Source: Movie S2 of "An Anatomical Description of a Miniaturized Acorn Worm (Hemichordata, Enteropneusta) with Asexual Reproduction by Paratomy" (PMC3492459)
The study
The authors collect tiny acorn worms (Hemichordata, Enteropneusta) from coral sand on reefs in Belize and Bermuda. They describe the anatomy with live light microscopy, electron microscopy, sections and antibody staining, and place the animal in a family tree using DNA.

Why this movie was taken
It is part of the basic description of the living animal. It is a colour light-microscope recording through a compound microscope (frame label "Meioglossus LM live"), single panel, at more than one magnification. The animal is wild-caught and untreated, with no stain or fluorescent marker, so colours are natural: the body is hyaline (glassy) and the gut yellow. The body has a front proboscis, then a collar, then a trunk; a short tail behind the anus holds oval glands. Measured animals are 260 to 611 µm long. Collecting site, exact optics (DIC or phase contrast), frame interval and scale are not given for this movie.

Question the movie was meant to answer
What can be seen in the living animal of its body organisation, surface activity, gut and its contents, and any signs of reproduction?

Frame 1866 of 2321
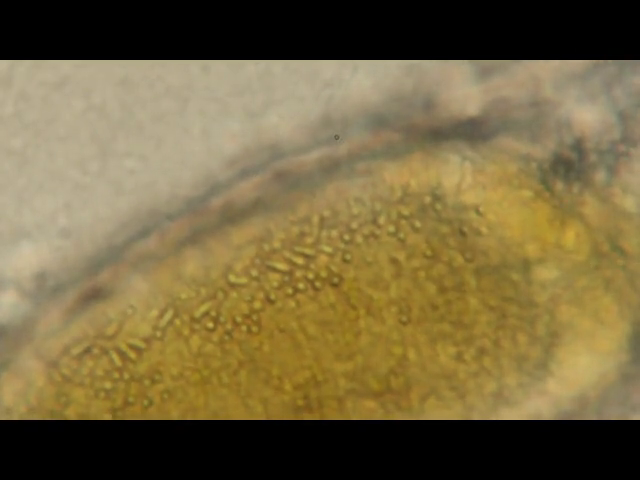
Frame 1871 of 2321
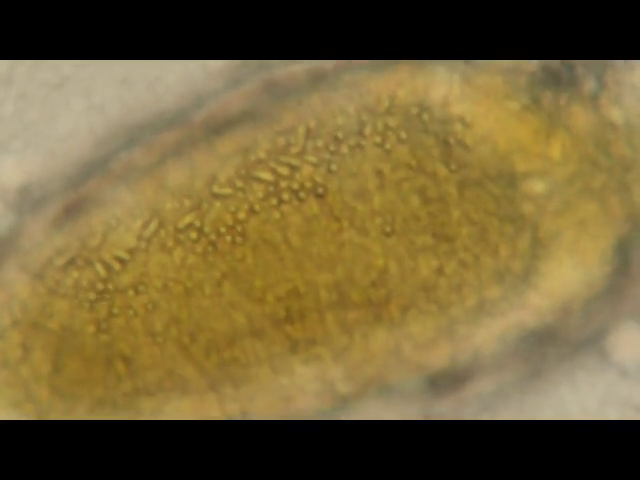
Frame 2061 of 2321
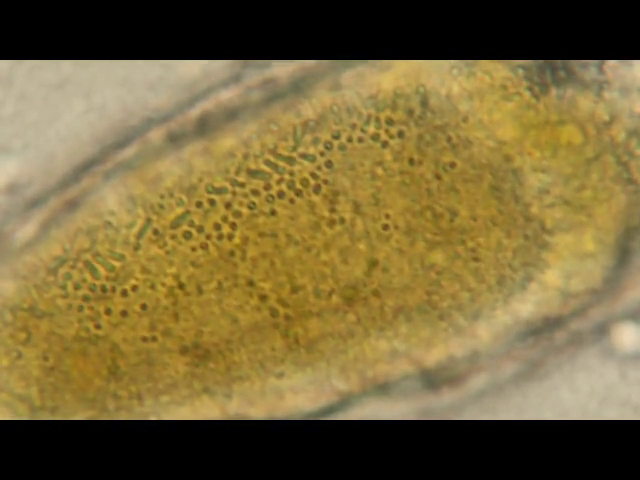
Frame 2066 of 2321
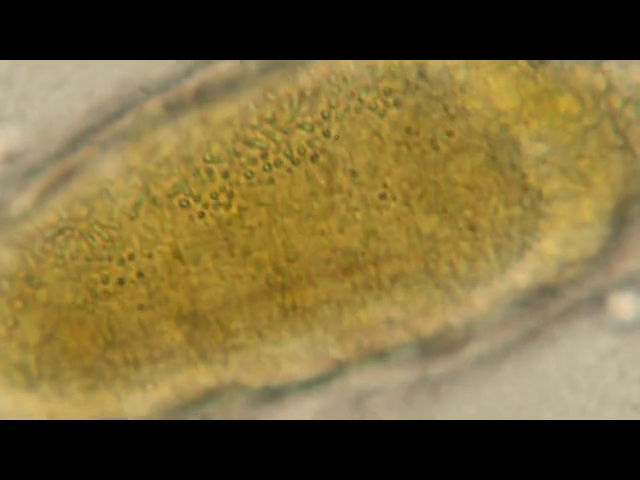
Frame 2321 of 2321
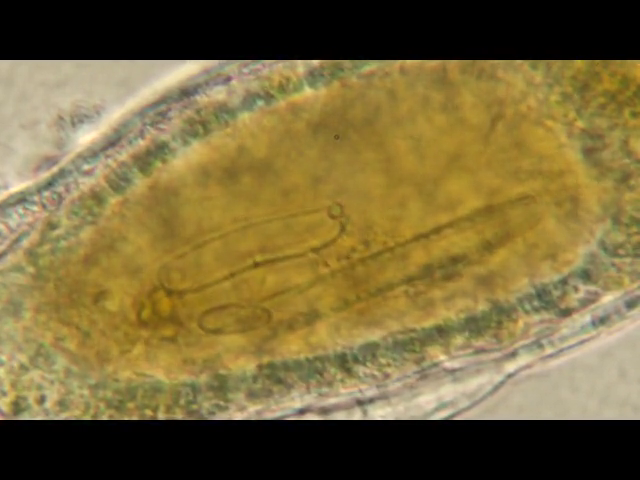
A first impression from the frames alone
One oval shell and small spheres move while the long shell stays aligned with the gut. Notes on the intervening frames describe an oval turning smoothly beside a still lining, and the sheets show changed outlines and sphere positions at 2188, 2254 and 2321. The long shell keeps its direction. Inference: ciliary flow may turn around the clump at the rear end while the long shell is wedged by its length, so the sac works as a stirred digestion chamber. A motile cell or a living alga among the contents could also move itself.

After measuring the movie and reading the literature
Food turns inside a tiny acorn worm's gut
In the one live miniature acorn worm filmed, swallowed diatom-like shells and particles in one gut chamber shift and turn while the gut wall beside them stays still; what moves them was not tested.

The decisive tests are missing. Cilia were not arrested, focus was not fixed, the frame rate is unknown and no full turn was recorded. What follows concerns one midgut in one animal.

The yellow sac is the midgut of the rear individual in a dividing pair (Fig. 1C), not the rear gut. It holds transparent shells, probably the diatoms mentioned in the paper, with spheres and a granular clump.

The motion is real. Six of seven inclusions inspected change place, outline or face; the long shell keeps its direction. The oval turns from about 18° below horizontal to 42° above it, with some 40° in frames 2221-2241, where focus on the lining is nearly steady (read by eye). In two of two steady-focus windows the lining stays similar over 12 frames (0.74-0.91) and the rear lumen does not (0.23-0.40). The lumen is low in contrast and a still-lumen control was not available, so the oval's turn is the stronger evidence. Refocusing accounts for some other appearances and disappearances.

The pattern of movement is less clear. The oval narrows and then leaves focus, the clump changes face in place, and the rear sphere rises and levels off. These suggest rolling about the gut's long axis. But the front sphere does not rise in either steady window; most of its rise spans refocusing. The small shell sinks while the oval rises, and both spheres also drift along the gut. One rigid roll therefore does not fit. A roll with shear and an eddy in the image plane both remain possible. A shell lying near the roll axis would keep its direction, so wedging is not needed, but neither was tested.

At low magnification one of three clips of the same gut shows a weak change: the oval's correlation drops to 0.47 beside lining at 0.79, then recovers to 0.70. Movie S1 cannot resolve the particles.

The driver is inferred. The lining does not squeeze in the steady windows, and self-propulsion would hardly move so many objects, so ciliary flow is likely. The paper's ciliation phrase is clearest for the hindgut, and no midgut cilia were seen acting on the contents. A stage shift just before the fast turn may have contributed.

The paper reports midgut diatoms and lists 'intestinal system' for this movie; keyword searches found no turning. Figs 1 and 5 were viewed. The later Meioglossus paper gave nothing in a keyword search. The nearest case opened is the cilia-turned mollusc style. What is left is a modest new instance in one animal, without a shown mechanism.

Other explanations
1) Circulation or shear in the image plane, including the first reader's eddy round the clump. For: oval swings about its clump end; small shell sinks while the oval rises; front sphere moves forward, then back. Against: oval changes width and leaves focus; no sphere circles the clump. About 0.35.
2) Focusing through fixed shells. For: real refocusing at about 2125-2165 and 2245-2281 explains part of the appearances. Against: oval turn and rear-sphere travel in steady focus. About 0.04 as the whole explanation.
3) Muscular squeezing as driver. For: the paper reports circular and longitudinal muscles round the gut. Against: lining is still in the two steady windows. About 0.15.
4) Motile cell or living alga. Against: 6 of 7 inclusions change, including spheres and clump. About 0.03; a single self-moving item among passively carried ones is not excluded.
5) Settling or relaxation after handling or stage movement. For: rearward drift; a stage shift at 2197-2217 comes just before the fast turn. Against: oval and rear sphere rise in the image, and the change continues to 2321; gravity direction in the frame is unknown. About 0.1.

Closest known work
Nearest opened: PMC13682894, mollusc crystalline style, a gelatinous rod turned by style-sac cilia, 11-90 turns/min in work it cites, proposed as a mixer. Same: material in a gut chamber turns against a still wall. Differs: secreted rod, cilia established, full turns. What is left as new: only that it is seen in one Meioglossus midgut, without mechanism.
PMC11039715, Meioglossus 2024: keyword search for diatom, rotat, feeding, food and gut content returned no report. PMC11021339: acorn worm gut with diatom remains and faecal cord; no rotation found. PMC6011522: acorn worm larvae with algae in stomach; none in passages returned. PMC3751302: pilidium feeding; none in passages returned. PMC6015868: amphioxus digestion; no match. Opened means keyword passages, not whole papers.
From memory, untested: rotating food cords in amphioxus and bryozoans, and turning stomach contents in ciliated larvae, are textbook.

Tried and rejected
Registration to one reference failed across refocusing (0.15-0.33); stepwise registration replaced it, with weak links at 2273-2281 (0.48-0.68). Kymographs without registration were contaminated by stage shifts. Front zooid midgut (frames 689-745): lumen 0.48-0.95 against lining 0.86-0.98, no clear inclusions, inconclusive; it also shows that lumen correlation can dip without a tracked object. My earlier statement that both spheres rise like objects on one rolling mass is withdrawn: it rested on frames that include the refocus.

